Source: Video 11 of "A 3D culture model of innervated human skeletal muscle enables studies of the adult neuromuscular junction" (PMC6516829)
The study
The authors grow human muscle progenitors with human pluripotent stem cell-derived motor neuron clusters in a fibrin/Geltrex gel held between two anchors, and test whether the tissue can be used to study the human neuromuscular junction and its diseases.

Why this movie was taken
It is part of a model of autoimmune myasthenia gravis. A day-14 co-culture had been kept from day 11 with IgG from a patient with anti-acetylcholine receptor myasthenia gravis (300 nM) and 2% human serum, a source of complement; a companion movie uses healthy IgG. The muscle cells (immortalized human line AB1167) express the calcium sensor GCaMP6 (green, brighter when calcium rises). L-glutamate (50 µM) is used to stimulate motor neurons, not muscle directly; acetylcholine (100 µM) acts directly on muscle receptors. Additions are labelled on screen. Single-panel epifluorescence; the yellow dotted line marks the motor neuron cluster. Calcium movies were recorded at 4X, 12 frames per second; no clock or scale bar is visible in the frames supplied.

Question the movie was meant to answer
After this treatment, does muscle calcium change with each stimulus, and if so where and how much of the tissue is involved?

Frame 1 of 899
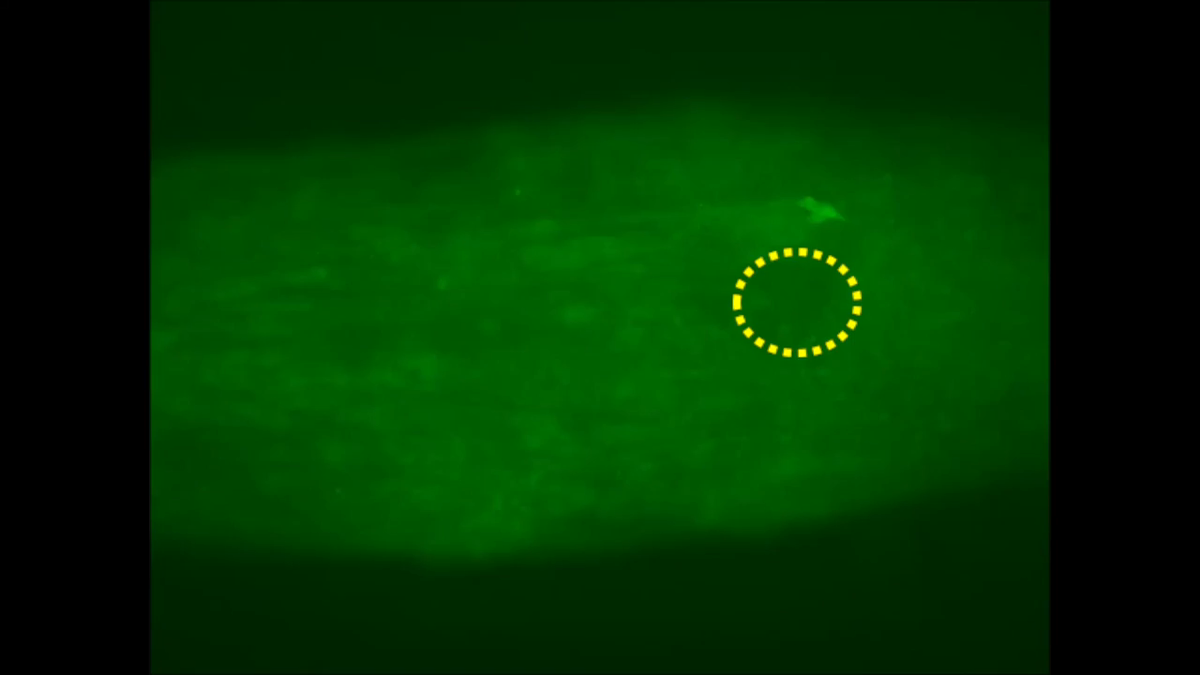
The muscle fibres in this tissue appear to be at rest: GCaMP6 is dim and fairly even across the band, with faint streaks running along its length where fibres lie aligned between the two anchors. No stimulus is labelled yet, so this serves as the baseline, although one frame cannot rule out spontaneous activity. The outlined motor neuron cluster is slightly darker than the surrounding muscle, as expected if only the muscle cells carry the sensor; neuronal firing can therefore be read only through its effect on muscle. One compact, brighter cell beside the cluster may have high resting calcium, strong sensor expression or poor health.

Normally, glutamate excites the motor neurons, their axons release acetylcholine, and acetylcholine receptors depolarize the fibres, which release calcium from the sarcoplasmic reticulum. In myasthenia gravis, patient IgG is known to block receptors, cross-link them for internalization and recruit complement that damages the postsynaptic membrane. Three days of IgG plus serum could thus have weakened transmission here, but resting fluorescence cannot show that. Glutamate will test the whole nerve-to-muscle path, while acetylcholine bypasses the neurons to test receptors across the muscle. Because patient IgG attacks those same receptors, a weak acetylcholine response would not by itself mean the fibres cannot release calcium.

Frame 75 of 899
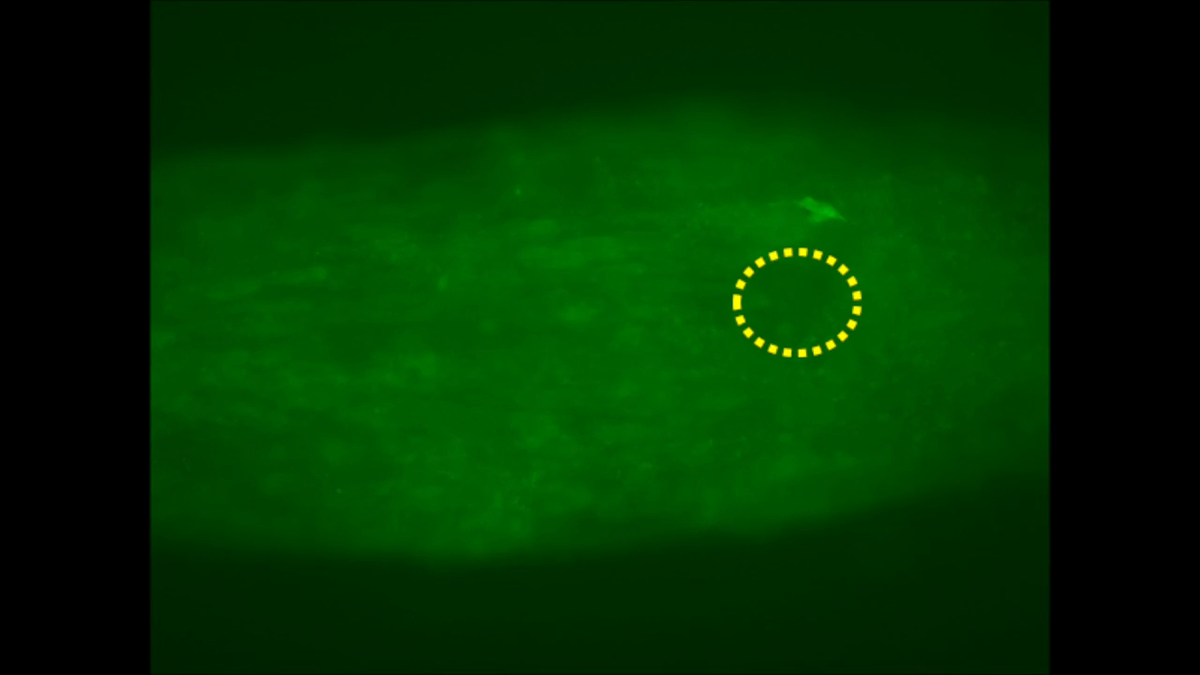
The muscle is nearly all at rest, but one fibre already releases a little calcium on its own before any stimulus. About midway through this stretch, a thin segment aligned with the band, some three cluster widths from the motor neurons, brightens abruptly and faintly, then fades slowly while its neighbours stay flat. GCaMP6 shows no wave or rise around the cluster and no fibre visibly shortens. The interval is short: the file repeats each recorded image about four times, so it holds roughly 17 images, or 1.5 seconds if each took one twelfth of a second.

This event looks spontaneous, from the muscle itself or from unprompted motor neuron firing, and one faint example cannot tell which. A lone fibre flash after glutamate would therefore not by itself prove nerve drive.

The compact bright cell holds a steady signal, so it is not visibly spiking. The quiet elsewhere says little about patient IgG, because healthy fibres can also rest when undriven, but a broad calcium rise would stand out clearly.

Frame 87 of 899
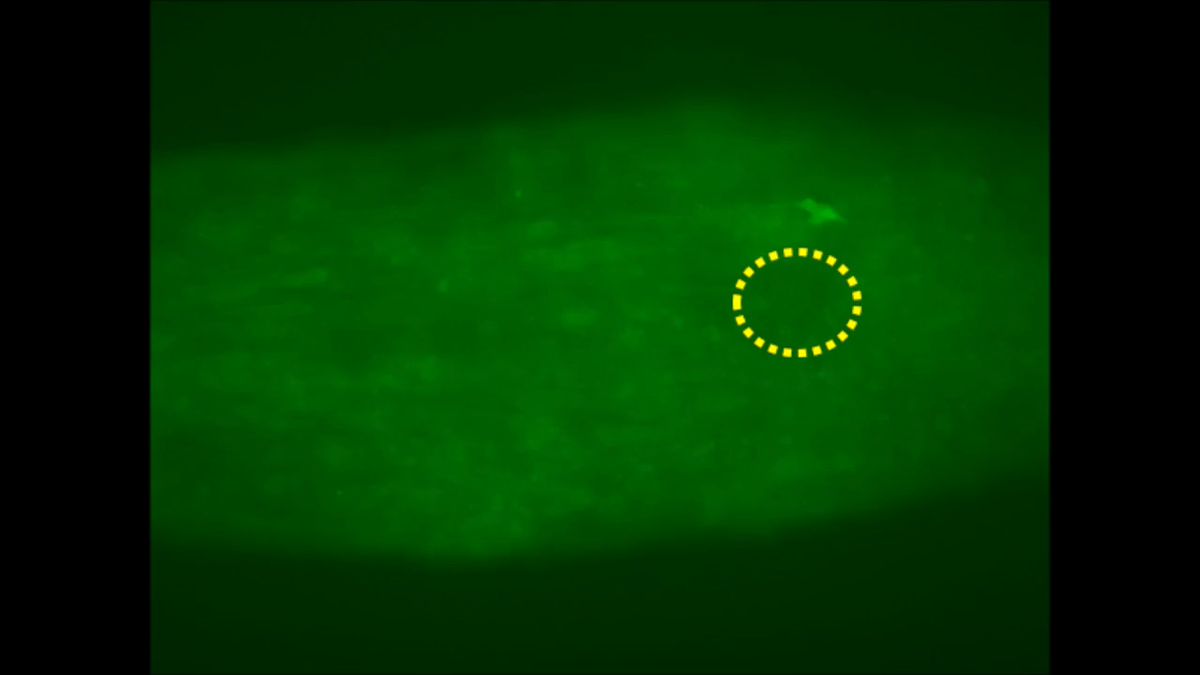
The muscle fibres show no new calcium release around the motor neuron cluster or along the band, and no stimulus is labelled yet. For a single recorded image, fibre detail and the compact bright cell smear out together, then return in the same places. This is best read as a brief disturbance of the dish or focus, not a fall in muscle calcium. The field is left very slightly brighter, but the cell-free surroundings gain at least as much as the muscle, so that is stray light and not a calcium rise.

A twitch is an unlikely cause: the tissue edges hold their position, the fibres do not visibly shorten along the band, and the calcium signal that should accompany contraction is missing. The disturbance could come from refocusing or from someone touching the dish, perhaps before an addition. The fibres show no visible response to it, though a weak single-fibre transient could have been hidden during the blur.

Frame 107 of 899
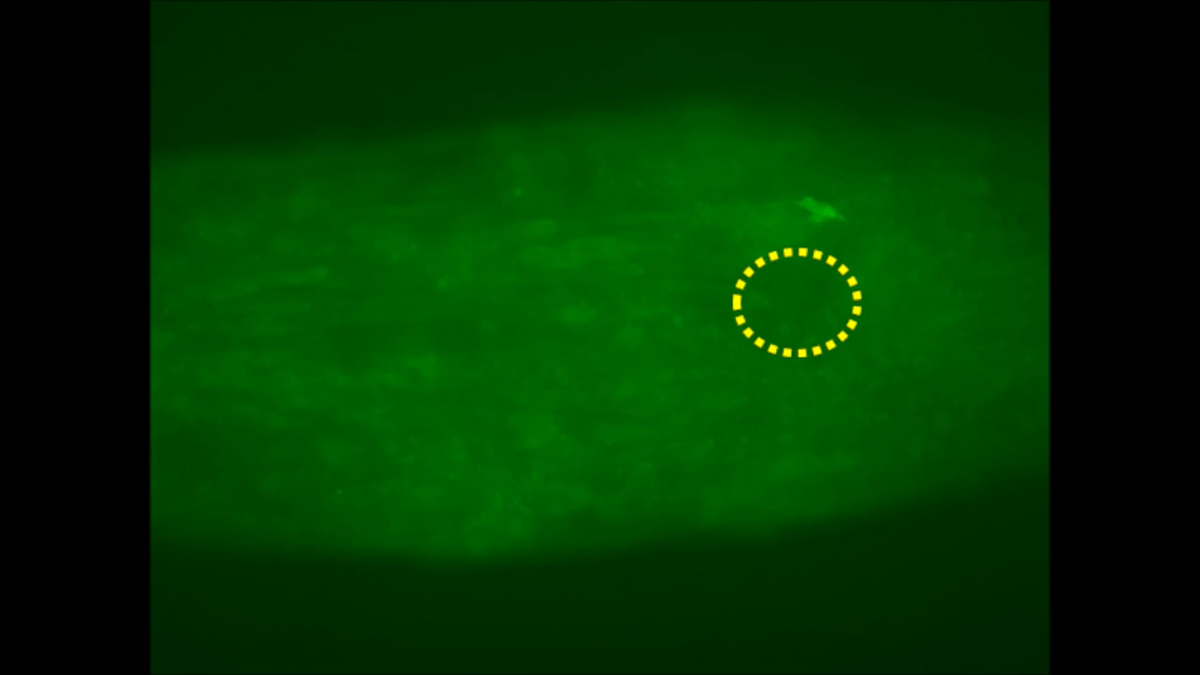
The muscle fibres stay at rest for these few further recorded images, well under half a second at 12 images per second. GCaMP6 shows no flash, wave or spreading rise beside the motor neuron cluster or along the band, and no stimulus is labelled yet. Fibres and small bright spots come into slightly different focus without a further gain in signal, so this is not calcium release. The fibres also do not visibly shorten.

The disturbance has therefore set off no calcium response so far. Any motor neuron firing at this point is either absent or too weak to produce a visible muscle response; the unlabelled neurons cannot tell us which. The patient IgG's effect on transmission remains untested until glutamate is added.

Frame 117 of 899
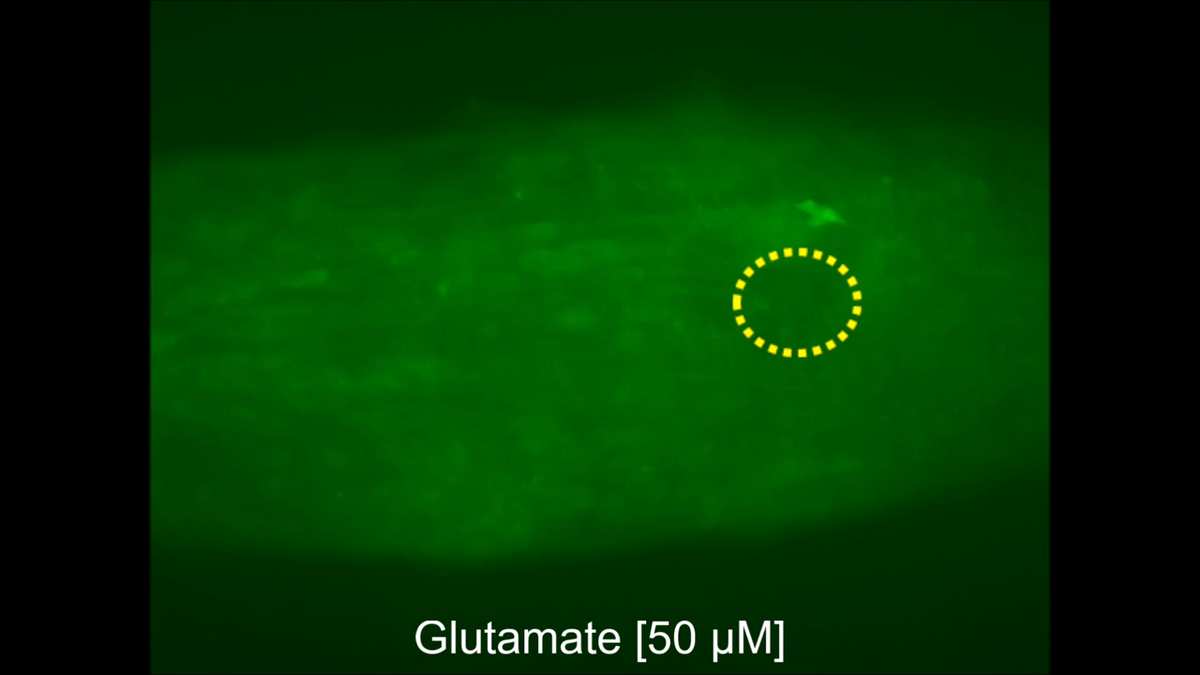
The motor neurons now face their first stimulus, with glutamate labelled as added, but the muscle fibres have not visibly responded. GCaMP6 around the cluster and along the band returns to about its baseline level after a blurred image, probably caused by the addition itself. The streaks and compact bright cell sharpen again because focus recovers; no flash starts beside the cluster or spreads along a fibre, and no fibre visibly shortens.

It is too early to call this failed transmission. Only about one new recorded image has come since the label appeared, roughly a tenth of a second at 12 images per second, and glutamate must still mix through the medium and diffuse through gel and cells to the neurons. Once they fire, synaptic transmission and calcium release should take only tens of milliseconds, so drug delivery is probably the slow step. A response during the blur could have been missed, but none persists. If glutamate drives transmission, calcium should rise first in fibres contacted by the cluster's axons.

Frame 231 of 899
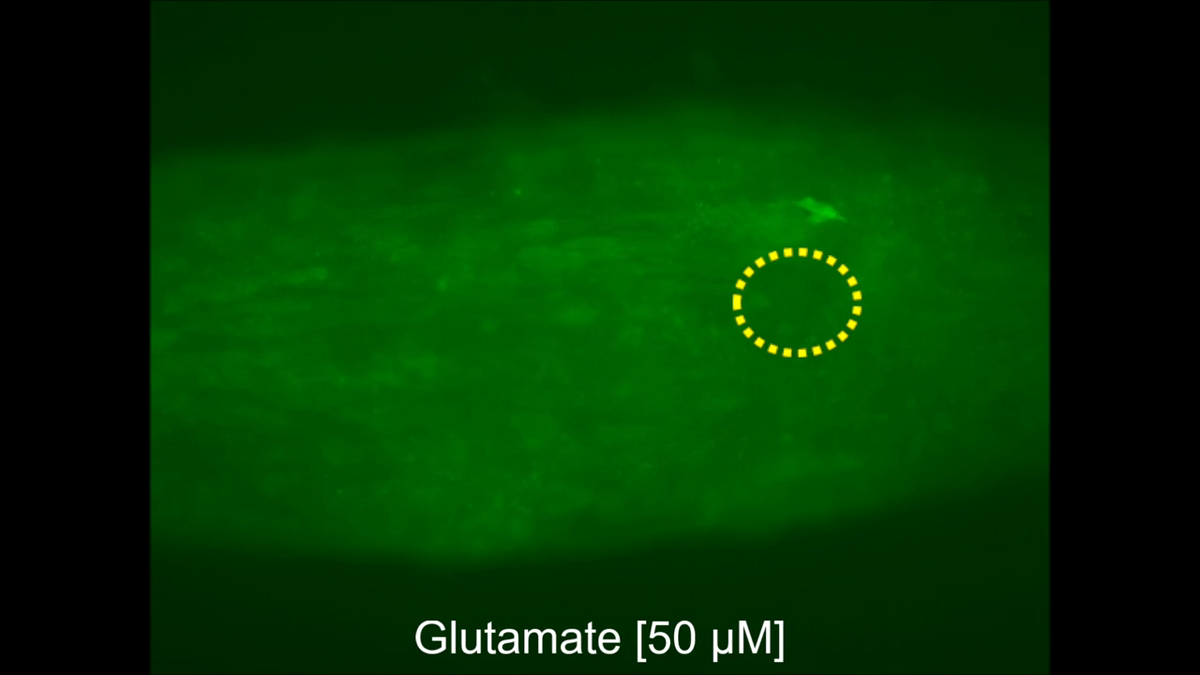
Under glutamate, a very few muscle fibres begin to release calcium while almost all the others stay quiet. About eight recorded images after the label appears, a thin segment aligned with the band brightens, builds over six more images and then fades. A small spot farther along the same line, toward the cluster, lights with it, so both may belong to one long fibre. A second fibre, within half a cluster's width of the motor neurons, then flickers faintly, and soon afterwards both flash in the same recorded image and fade within about three.

Neighbouring muscle does not brighten, so these are fibre transients and not refocusing. Coincident firing of two separate fibres hints at shared motor neuron drive, but one coincidence could be chance, and a fibre had also flashed faintly before glutamate. No rise spreads broadly from the cluster and no fibre visibly shortens.

Only about two seconds of glutamate have been recorded at 12 images per second, so slow delivery remains possible. Such sparse activity fits transmission weakened by patient IgG, but also poor innervation or mostly silent neurons; acetylcholine will help test the muscle's receptors.

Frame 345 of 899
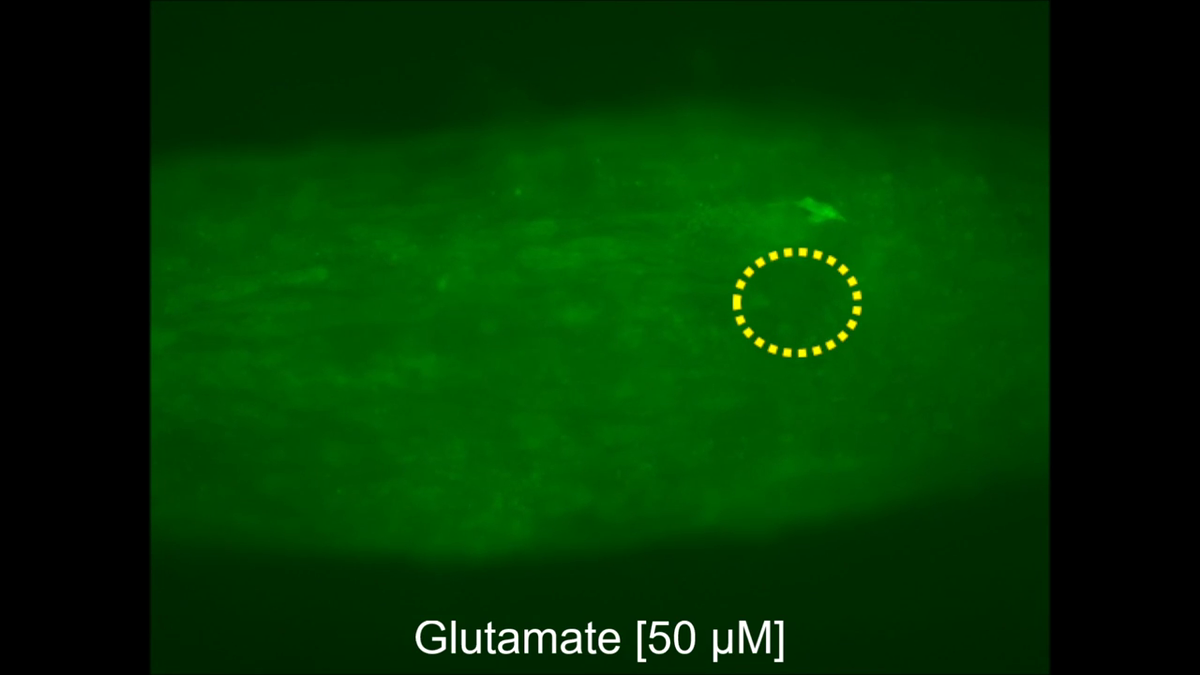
The same sparse muscle fibres keep releasing calcium under glutamate, then fall quiet. The fibre nearest the motor neuron cluster brightens again on its own and fades; the fibre farther away then flashes twice more, each time for only a few recorded images, with the spot along its line. The surrounding muscle does not join in and no fibre visibly shortens. For about the last third of this interval no further event is visible. The whole field dims very slightly, the cell-free surroundings included, so that is not a fall in calcium.

Repeated firing confined to two fibres suggests that a few connections may still work, or that a few fibres fire spontaneously more than the rest; their separate timing here weakens the case for one shared motor neuron. About 4.5 seconds of glutamate have now been recorded at 12 images per second without a broad response. Receptor loss or block by the patient IgG, with or without complement damage, would fit: at most endplates the potential may be too small to reach firing threshold. Silent motor neurons or sparse innervation would look the same, because the neurons carry no sensor.

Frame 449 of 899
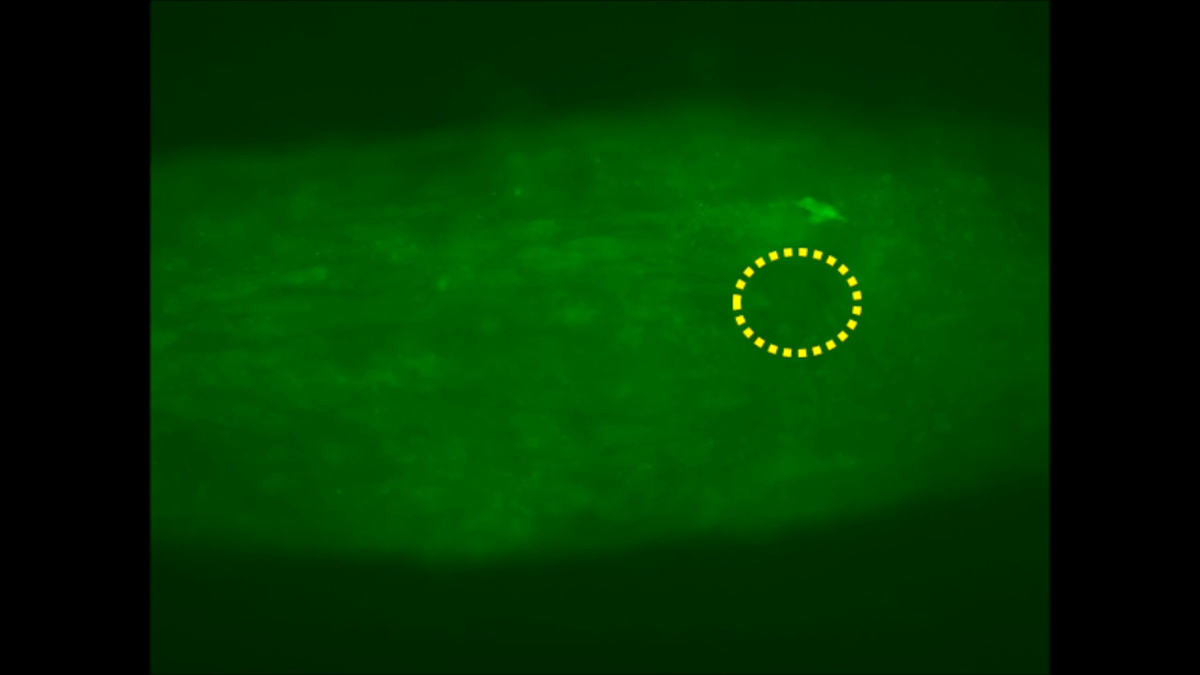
The muscle is almost silent through the end of the labelled glutamate period, about 78 recorded images or 6.5 seconds at 12 images per second. The two fibres active earlier do not flash again; one very faint, local brightening near the cluster side of the band is the only candidate event. Muscle around the motor neuron cluster stays flat, the fibres do not visibly shorten, and the compact bright cell holds steady.

Activity thus came early, in very few fibres, and then stopped. Under continued glutamate, neuronal receptors are known to desensitize, so firing that fades would be expected, although so short a test cannot exclude a later response. The nerve-to-muscle path has produced very little visible muscle calcium, which fits endplates weakened by patient IgG, but silent neurons or sparse innervation remain possible. The label is now gone without an obvious disturbance of the tissue, so glutamate may still be in the bath. The quiet muscle gives a clean baseline for acetylcholine.

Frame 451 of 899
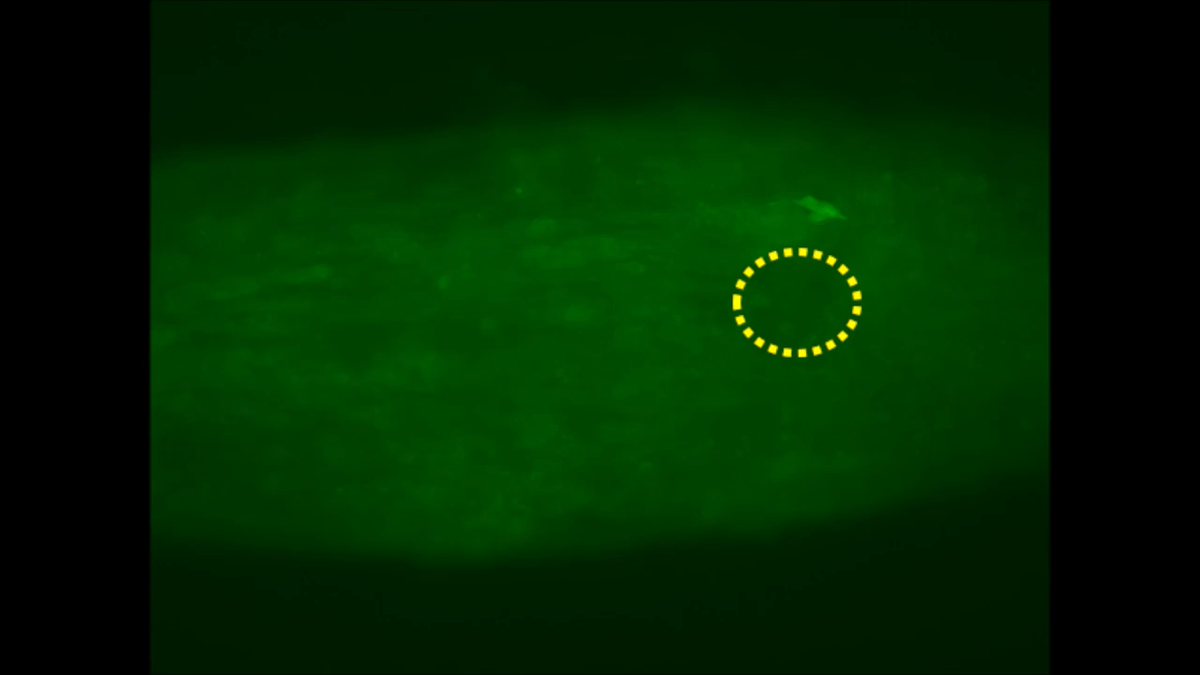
The muscle fibres show no calcium response here; they appear still at rest, with no flash, wave or shortening beside the motor neuron cluster or along the band. The whole field dims from one recorded image to the next. Because the cell-free area outside the tissue darkens along with the fibres and the compact bright cell, this is a change in illumination, exposure or clip, not a fall in muscle calcium or bleaching of GCaMP6.

The abrupt step, just as the glutamate label disappears, suggests a join between two recordings, although fibres and cluster keep nearly the same positions. The healthy-IgG companion movie has the same kind of step where its glutamate label ends, which supports a join. An unknown time may therefore have passed, and glutamate could have been washed out or the neurons could have recovered from desensitization; the frames cannot show which. The acetylcholine response should be judged against this dimmer baseline, not the brighter one I called clean in the last note.

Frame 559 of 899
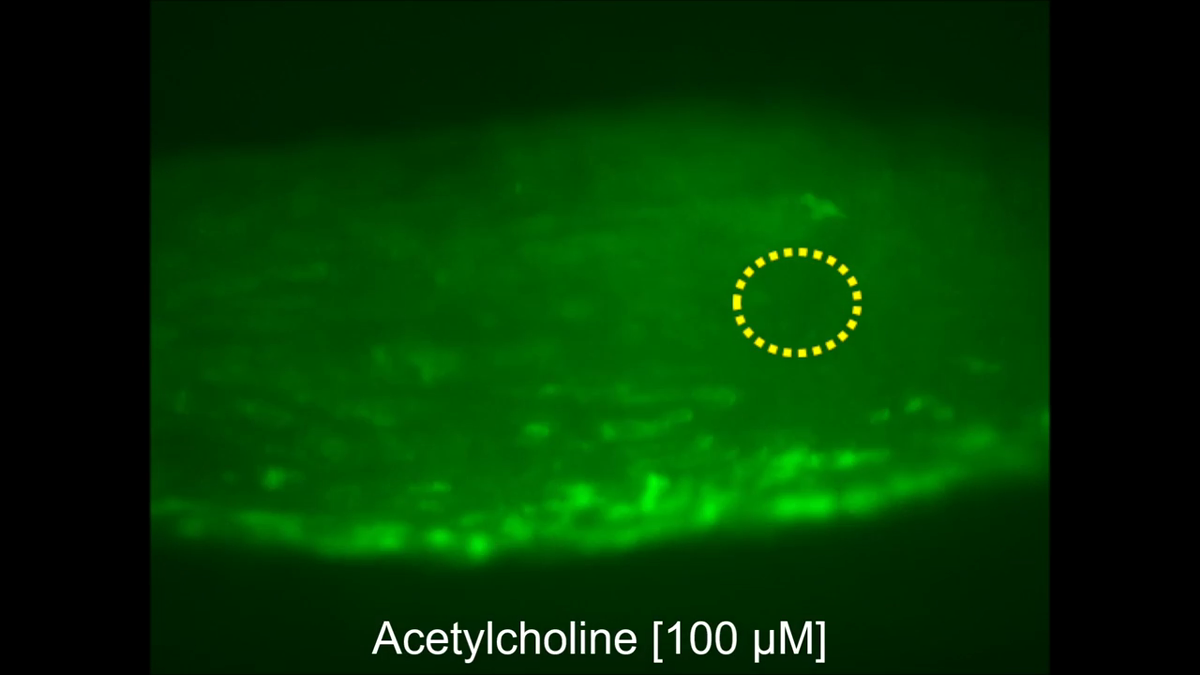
Acetylcholine now makes muscle cells along one side of the tissue release calcium, the first large response in this movie. The muscle stays quiet for about 20 recorded images after the dimming, with no fibre transient, then blurs, probably as the drug goes in. In the very next image GCaMP6 is already rising along one long edge, and over about three more, some three tenths of a second at 12 images per second, it brightens intensely in that strip and in scattered segments further in. The cluster's surroundings and the opposite edge show only a diffuse rise, and the compact bright cell does not flare beyond it.

The response starts far from the cluster, as expected if acetylcholine acts directly on muscle. The edge probably responds first because the drug reaches it first and must diffuse inward, though uneven receptor survival could give the same pattern. These cells evidently keep working receptors, calcium stores and sensor, so the weak glutamate response was not general muscle failure. Bath acetylcholine may recruit receptors outside synapses, so weakened endplates, silent neurons and poor innervation all remain possible.

